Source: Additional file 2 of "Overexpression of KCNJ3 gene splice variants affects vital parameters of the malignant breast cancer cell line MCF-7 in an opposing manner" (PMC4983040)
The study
KCNJ3 encodes GIRK1, a subunit of G-protein activated inwardly rectifying potassium channels. The authors made MCF-7 lines that permanently overexpress one of three GIRK1 splice variants (GIRK1a, GIRK1c or GIRK1d) fused to the fluorescent protein eYFP, or eYFP alone, and compared cell behaviours linked to malignancy.

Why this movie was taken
It belongs to the wound healing assay and shows the control line, MCF-7 eYFP (eYFP alone, no added GIRK1). Cells were grown to a confluent monolayer in 24-well plates, scratched in a straight line with a pipette tip, washed once and returned to growth medium. Single panel, greyscale transmitted-light view with no fluorescence channel shown; the scratch is the cell-free area between the two sheets. The methods give one image per hour over 72 h, and the file has 72 frames. No clock or scale bar is printed in the frames shown.

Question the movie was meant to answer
How do the edges of a scratched monolayer of control cells behave over time, and how much does the width of the gap change, if at all?

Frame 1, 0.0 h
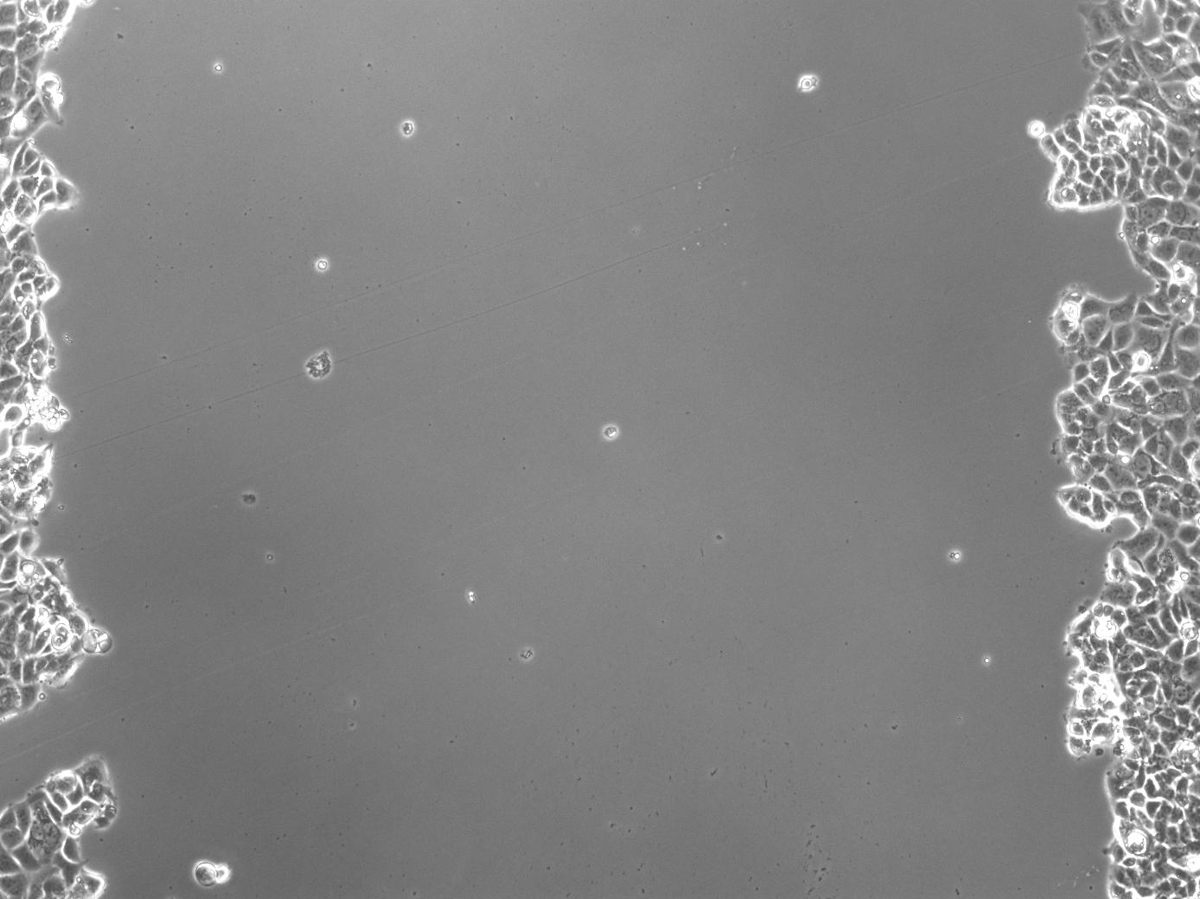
MCF-7 cells are luminal breast cancer cells that keep much of their epithelial character: E-cadherin junctions tie them to their neighbours, so they usually move as a cohesive sheet and rather slowly. Scratching removes neighbours on one side and exposes free substrate. In other epithelia, edge cells respond by polarising, extending Rac- and actin-driven lamellipodia, gripping the substrate through integrins and pulling on followers through their junctions, while division adds cells behind. This line carries eYFP without added GIRK1, so it sets the baseline closure against which the GIRK1 variants, which might alter membrane potential and motility, can be judged.

The monolayer has just been wounded and has not visibly begun to respond. Two sheets of tightly packed, polygonal cells face each other across bare substrate occupying about 84% of the field. Their margins are ragged, with blocks of cells jutting out and deep notches in both sheets, as expected when cells tear away in connected groups. Thick, phase-bright clumps at the edges are probably rounded, damaged or folded-back cells, and one vacuole-like, swollen cell already sits at the tip of the left front. Few broad, flat lamellipodia are evident. The scattered round bodies in the gap are probably detached cells or remnants that survived the wash; whether any are viable cannot yet be told.

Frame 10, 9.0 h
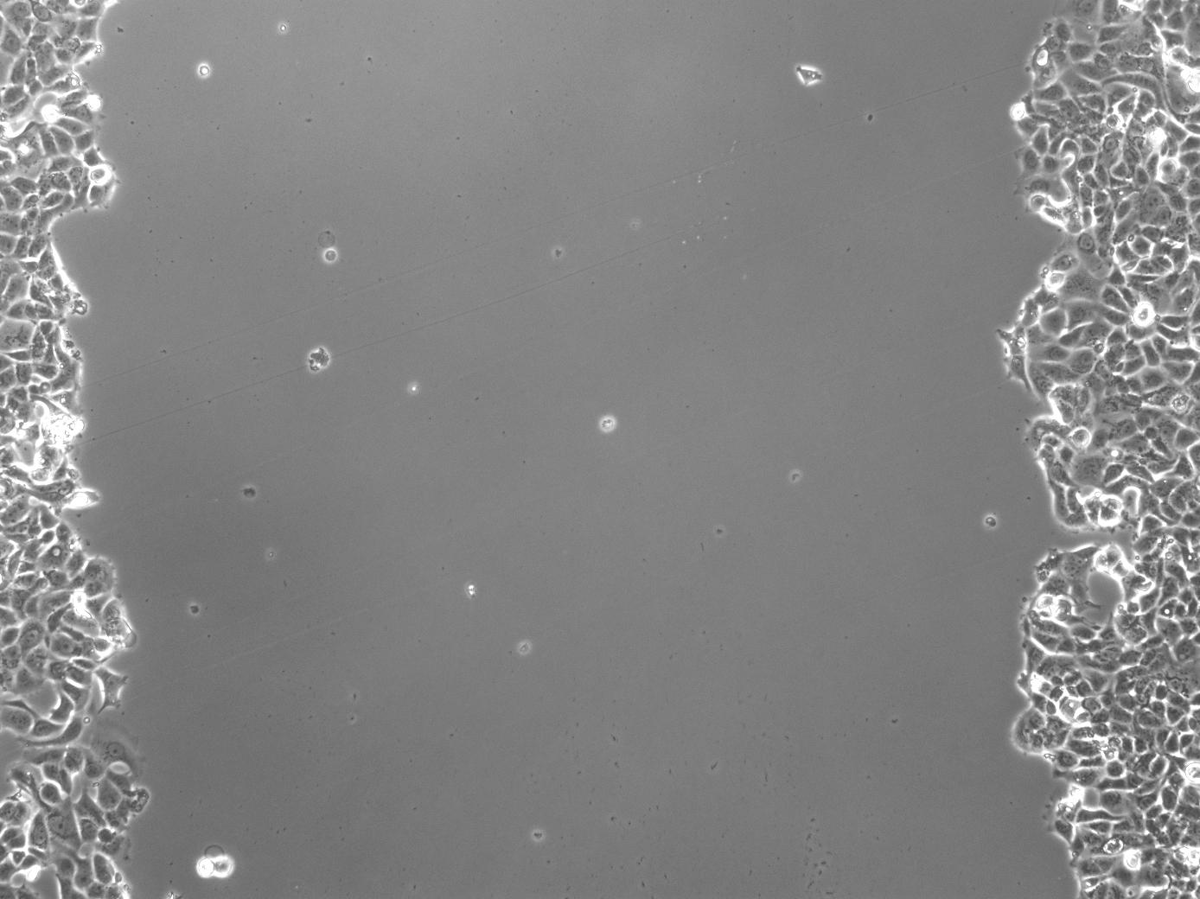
Both sheets are now advancing slowly and as cohesive fronts, narrowing the gap by about 8% in nine hours, with the two edges moving equally fast. The notches in the margins gain most. The deep notch in the left sheet is bridged at its mouth at about 7-8 h by an edge cell that flattens and fans out a broad, thin lamellipodium until it touches the opposite lip, leaving a slit behind; crawling therefore does the visible work there. The upper notch in the right sheet shallows into a smooth bay over a similar period. In other epithelia concave edges often close by contractile actin cables and convex ones by lamellipodial crawling (PMC12527913), so a cable may help in that bay, but this is a guess.

Elsewhere leading cells stay attached to their followers with small, pointed protrusions, consistent with strong E-cadherin adhesion. By 8 h a smooth-rimmed clearing opens just behind the right margin, perhaps because outward pulling separated cells, although local cell loss could do the same. One isolated body in the gap has become angular, so it is probably an attached, living cell; most others remain round.

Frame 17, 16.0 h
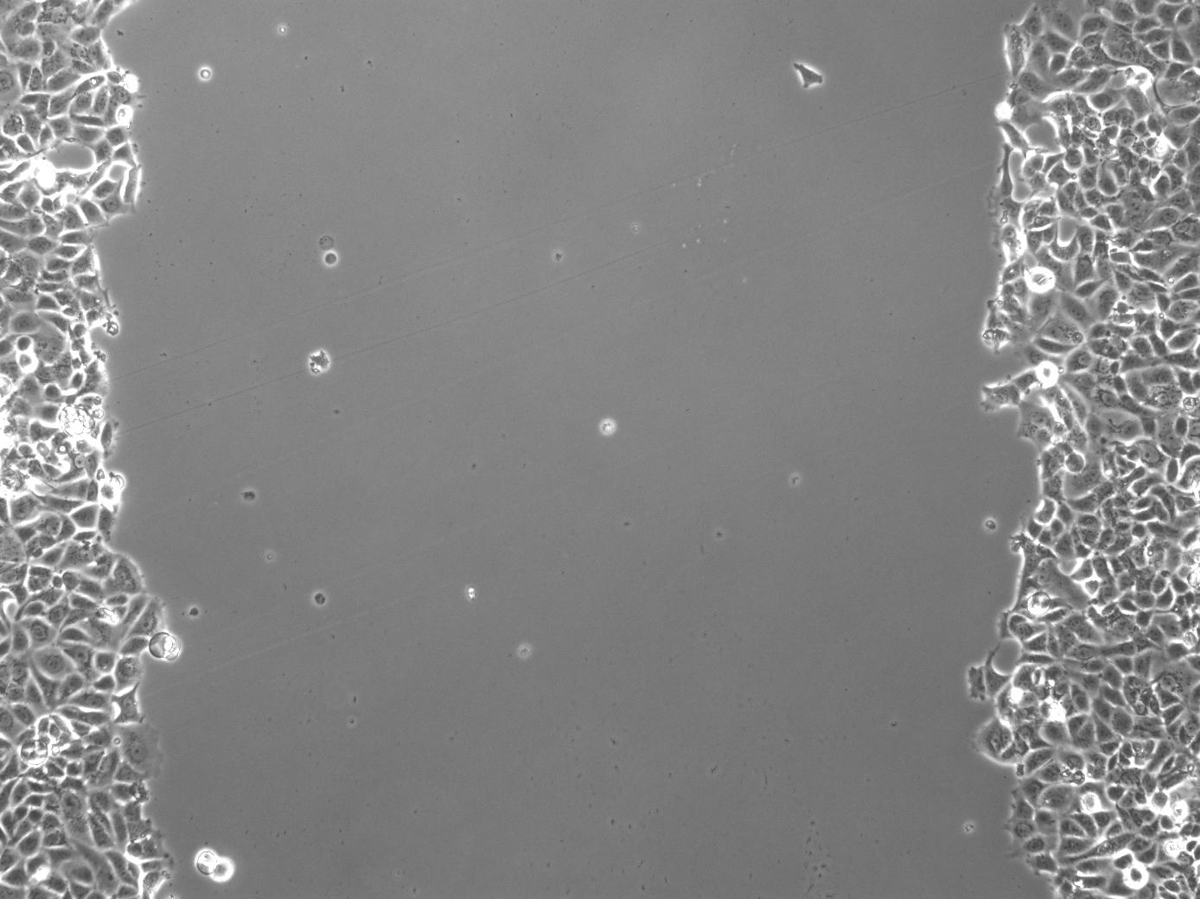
Both sheets keep creeping inward at much the same slow pace, taking roughly another 7% off the gap in seven hours, so the fronts show no clear acceleration. The monolayers also repair themselves: on the right, the clearing behind the margin and the cleft beside it both close by about 11-13 h, and on the left the slit behind the bridged notch fills, leaving straighter edges. That closure fits neighbours spreading while held by junctions; the flat cell that bridged the left notch keeps its broad lamellipodium. New openings near both fronts, some spanned by thin, arched leaders on the right from about 14 h, suggest that pulling by leaders still locally outpaces followers.

None of the edge cells migrates away alone. One on the left stretches, rounds up and lies free of the margin from about 12 h, but stays beside it and is back in contact by 16 h. The attached cell in the gap changes shape yet hardly moves. Bright round cells come and go in the sheets and some are probably mitotic. A bright pair at the right edge at 14 h is less likely to be a division: two already separate, spread cells retract there as an opening tears behind an arched leader, and one stays round through 16 h, which fits recoil. The vacuole-like, swollen cell is still round at the left front, more likely injured than dividing.

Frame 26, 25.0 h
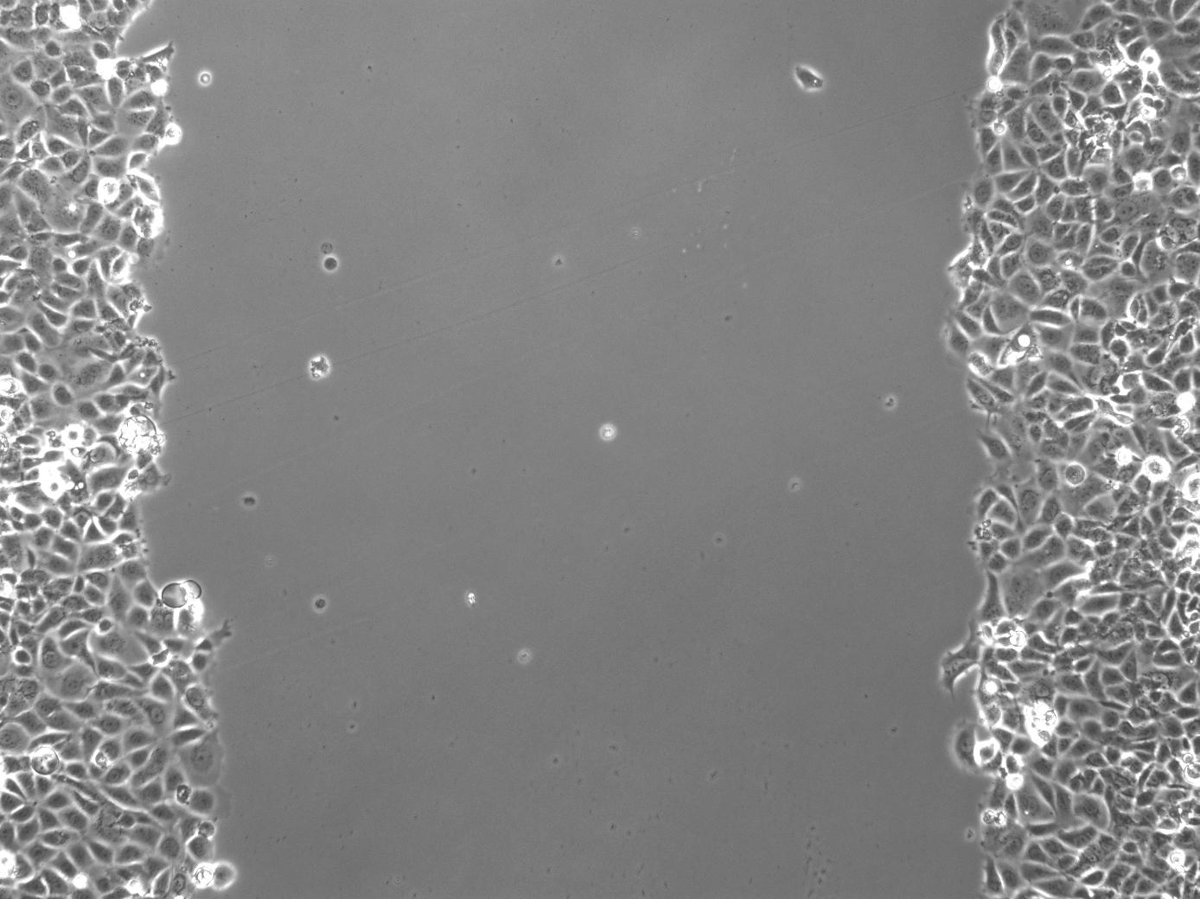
Both fronts keep advancing together, removing about 9% of the remaining gap in nine hours, at the same slow pace as before and with no burst. The sheets move as a mass: a bright, grainy clump just behind the left margin is carried forward about as far as the edge itself, so the advance is more than flattening of the front row. Followers are probably crawling or being pulled through junctions, with division possibly adding pressure.

The openings noted at 16 h have mostly closed by 22-25 h, and the bay midway along the right sheet fills, so followers catch up after leaders strain the sheet; a space arched over by a spiky leader lower on the right lasts longest, to about 24 h. A few pointed leaders protrude at 25 h but stay connected. The lone cell in the gap goes from angular to compact without travelling, as if poorly spread when it lacks neighbours. The swollen cell rides along at the front without visibly dividing, and the advancing sheet reaches a stationary pair of round bodies, probably debris or dying cells.

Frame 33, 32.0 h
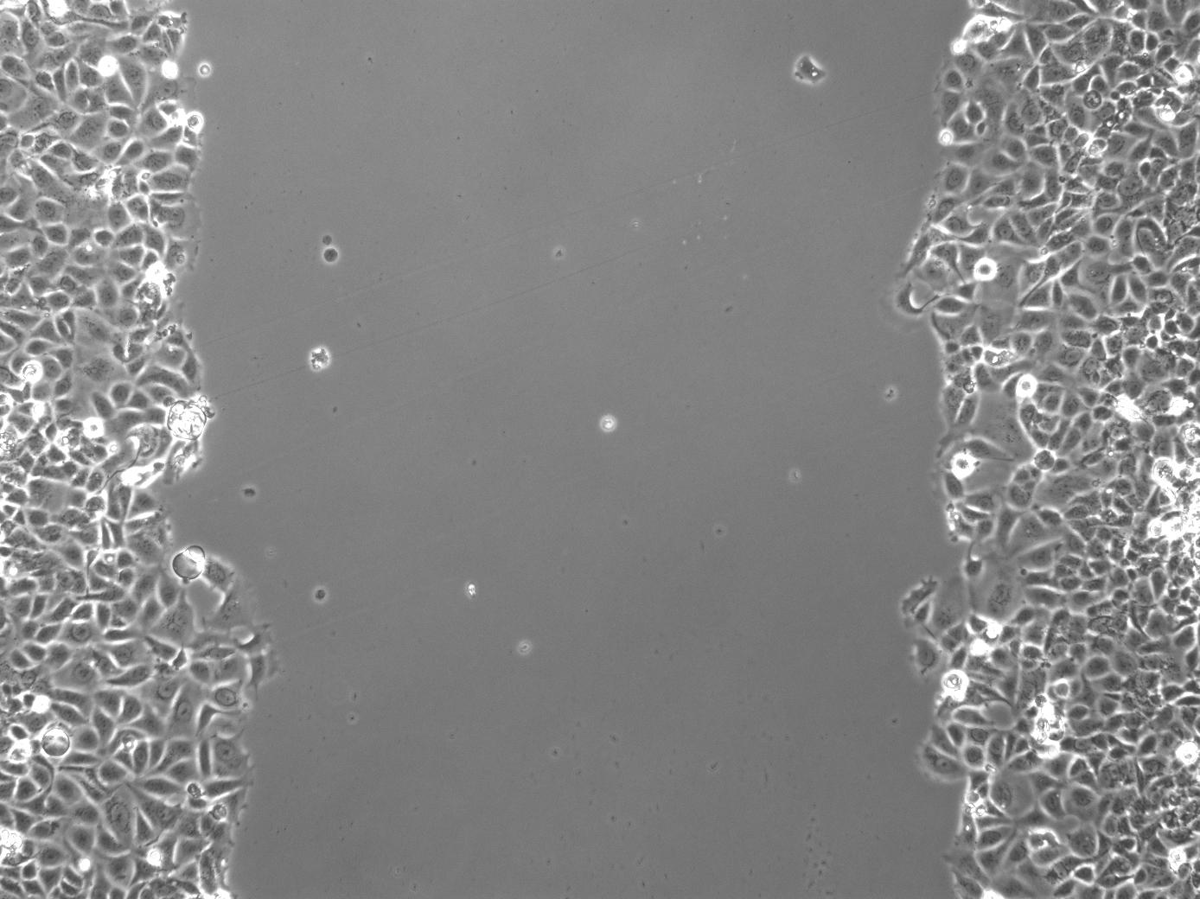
Both sheets keep advancing at much the same steady pace, removing a little under a tenth of the remaining gap in seven hours. The fronts are now less even. On the left, below the bay, small groups of flattened cells push out as a broad bulge by 28-32 h, and a leader with a wide, thin rim appears by 32 h. These lamellipodial leaders resemble the flat cell that bridged the early notch more than the pointed protrusions, yet all stay in contact with the sheet. Some cells behind this front are large and spread while those deeper stay small and crowded, so cell spreading probably contributes to the advance alongside crawling.

The same sheet carries its grainy clump forward with the edge, but the bay below the clump persists, so not every concavity closes quickly. Neighbours spread past the swollen cell, which trails them, consistent with a passive passenger. New bright, round cells near the front at 32 h are probably mitotic. The lone cell changes shape again without travelling.

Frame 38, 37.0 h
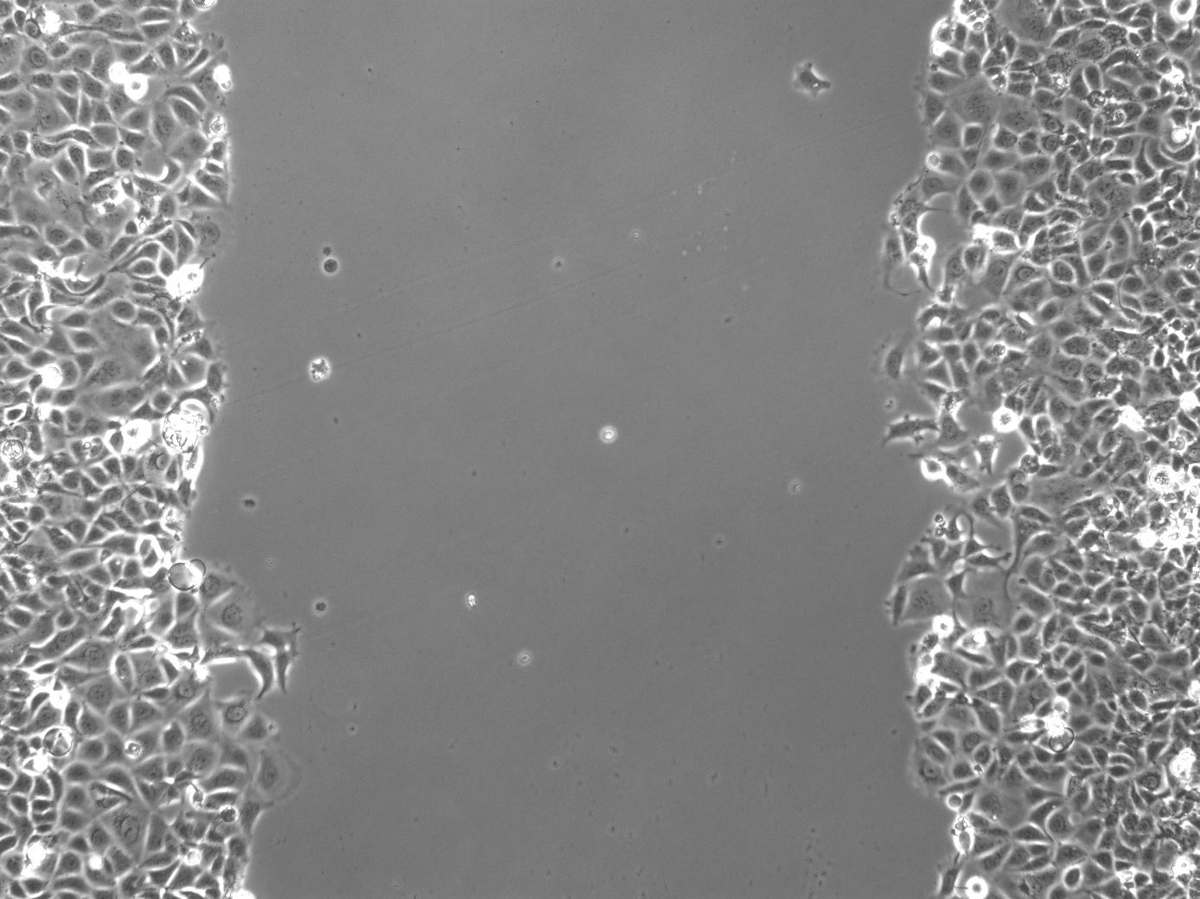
The fronts keep moving at a similar pace, taking roughly another 6% off the gap in five hours, but leaders now strain the sheet more visibly. At the bulge below the left-hand bay, two or so spiky leaders advance from 33 h and an opening appears behind them by 35 h. By 37 h it is larger, and only a stretched bridge seems to tether them, probably because they pull faster than followers crawl. Just below, a flattened cell spreads a broad, thin lamellipodium while staying joined to its neighbours.

The opposite front loosens similarly: elongated, spiky cells project singly or in small groups, with spaces behind, and one looks nearly detached. None clearly escapes.

The left-hand bay becomes shallower, with a smooth margin and elongated edge cells, which would fit an actin cable, though crawling could do this too. The grainy clump has now stalled while the sheet above it advances, so it is not always carried along. A rounded edge cell at 33 h is gone an hour later, probably a mitosis.

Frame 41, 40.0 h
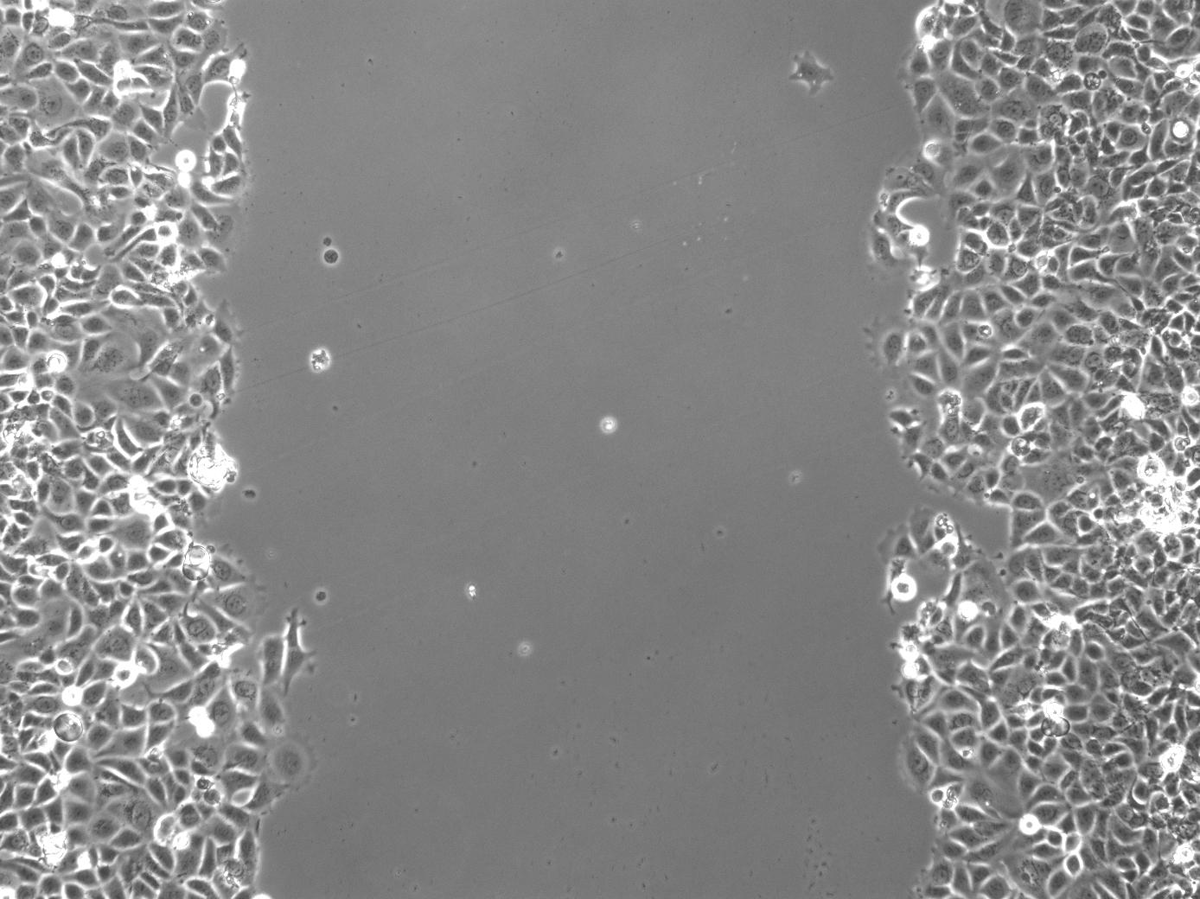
A leading group of three cells breaks loose, but the sheet overtakes it, so separation here is brief rather than true dispersal. The stretched bridge is gone by 38 h, leaving one smooth cell beside two spiky ones, all still touching. They change shape and turn but gain little ground, while cells behind and below spread and appear to touch them again by 40 h. The tether probably failed under tension, and weak net travel without followers matches the lone cell in the gap.

Overall closure stays slow, at roughly 4-5% of the remaining gap in three hours. In the right sheet, the scattered spiky cells become a compact front by 40 h, but a smooth-sided cleft opens below them and the upper hole persists. A new opening behind the upper left-hand margin leaves a thin strip of edge cells ahead. Openings near both fronts are now more numerous than at any earlier time, so this is a peak of strain in the sheets. Two bright, paired cells at the right front at 39 h are gone an hour later, probably a division. The grainy clump moves forward again, so its stall was temporary.

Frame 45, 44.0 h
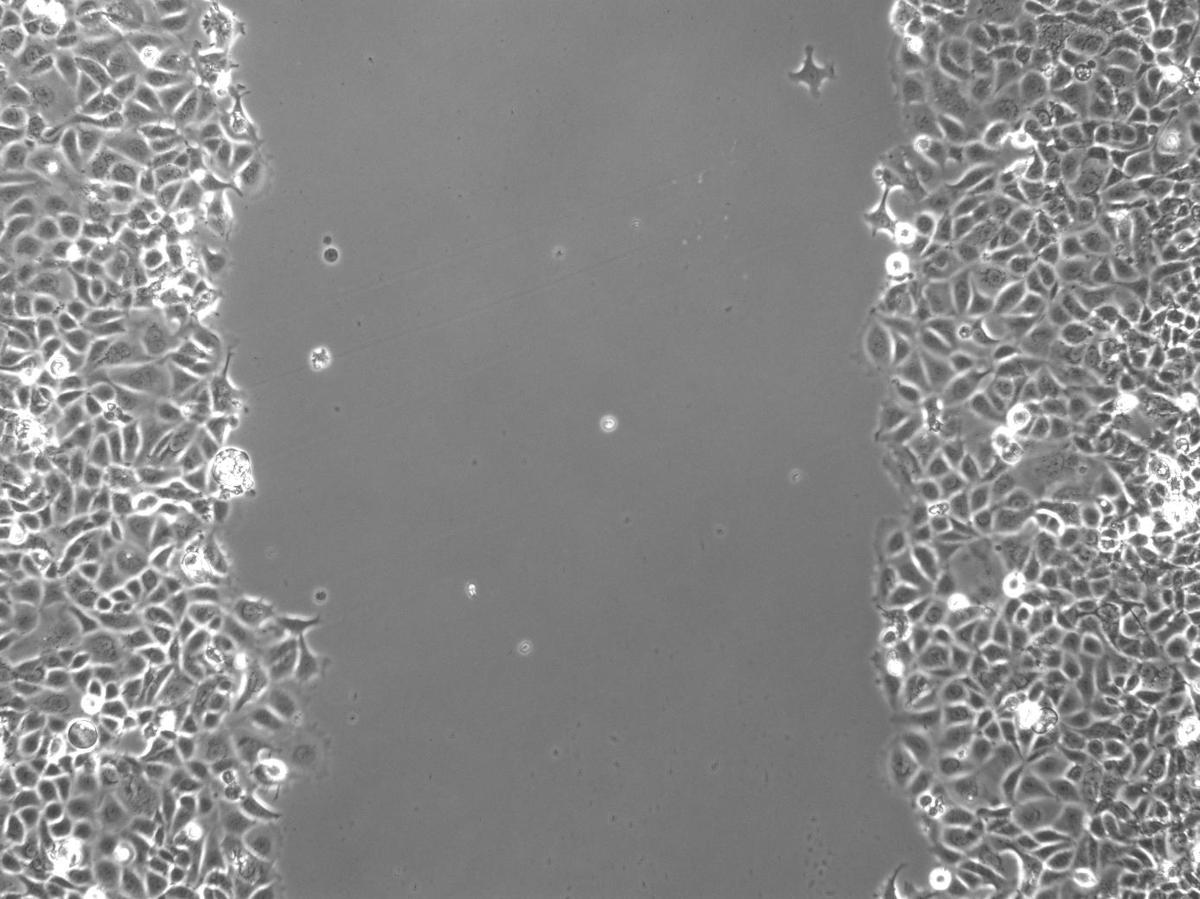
The sheets spend these four hours consolidating, and the advance is the slowest so far, only about 3% of the remaining gap, while followers fill the spaces their leaders opened. The cleft across the right-hand front seals by about 42-43 h and the hole above it largely fills, although a spiky cell still projects there. On the left, the thin upper strip tears at its upper end by 41 h, opening the space behind it into the wound; the free strip draws back toward the sheet and followers fill the space by 43-44 h. That recoil, together with leaders slowing, probably explains why net closure falters.

The formerly detached group stays mobile and spiky but is back in broad contact with the sheet by 44 h, confirming that its separation was temporary. A space that opens deeper in this sheet at 41 h has nearly closed by 44 h, which fits rearrangement well behind the edge, perhaps after cell rounding or local tension.

New rounded cells near both fronts may be mitotic. The lone cell spreads into a four-pointed star without travelling, so it is attached and active yet lacks sustained directional movement.

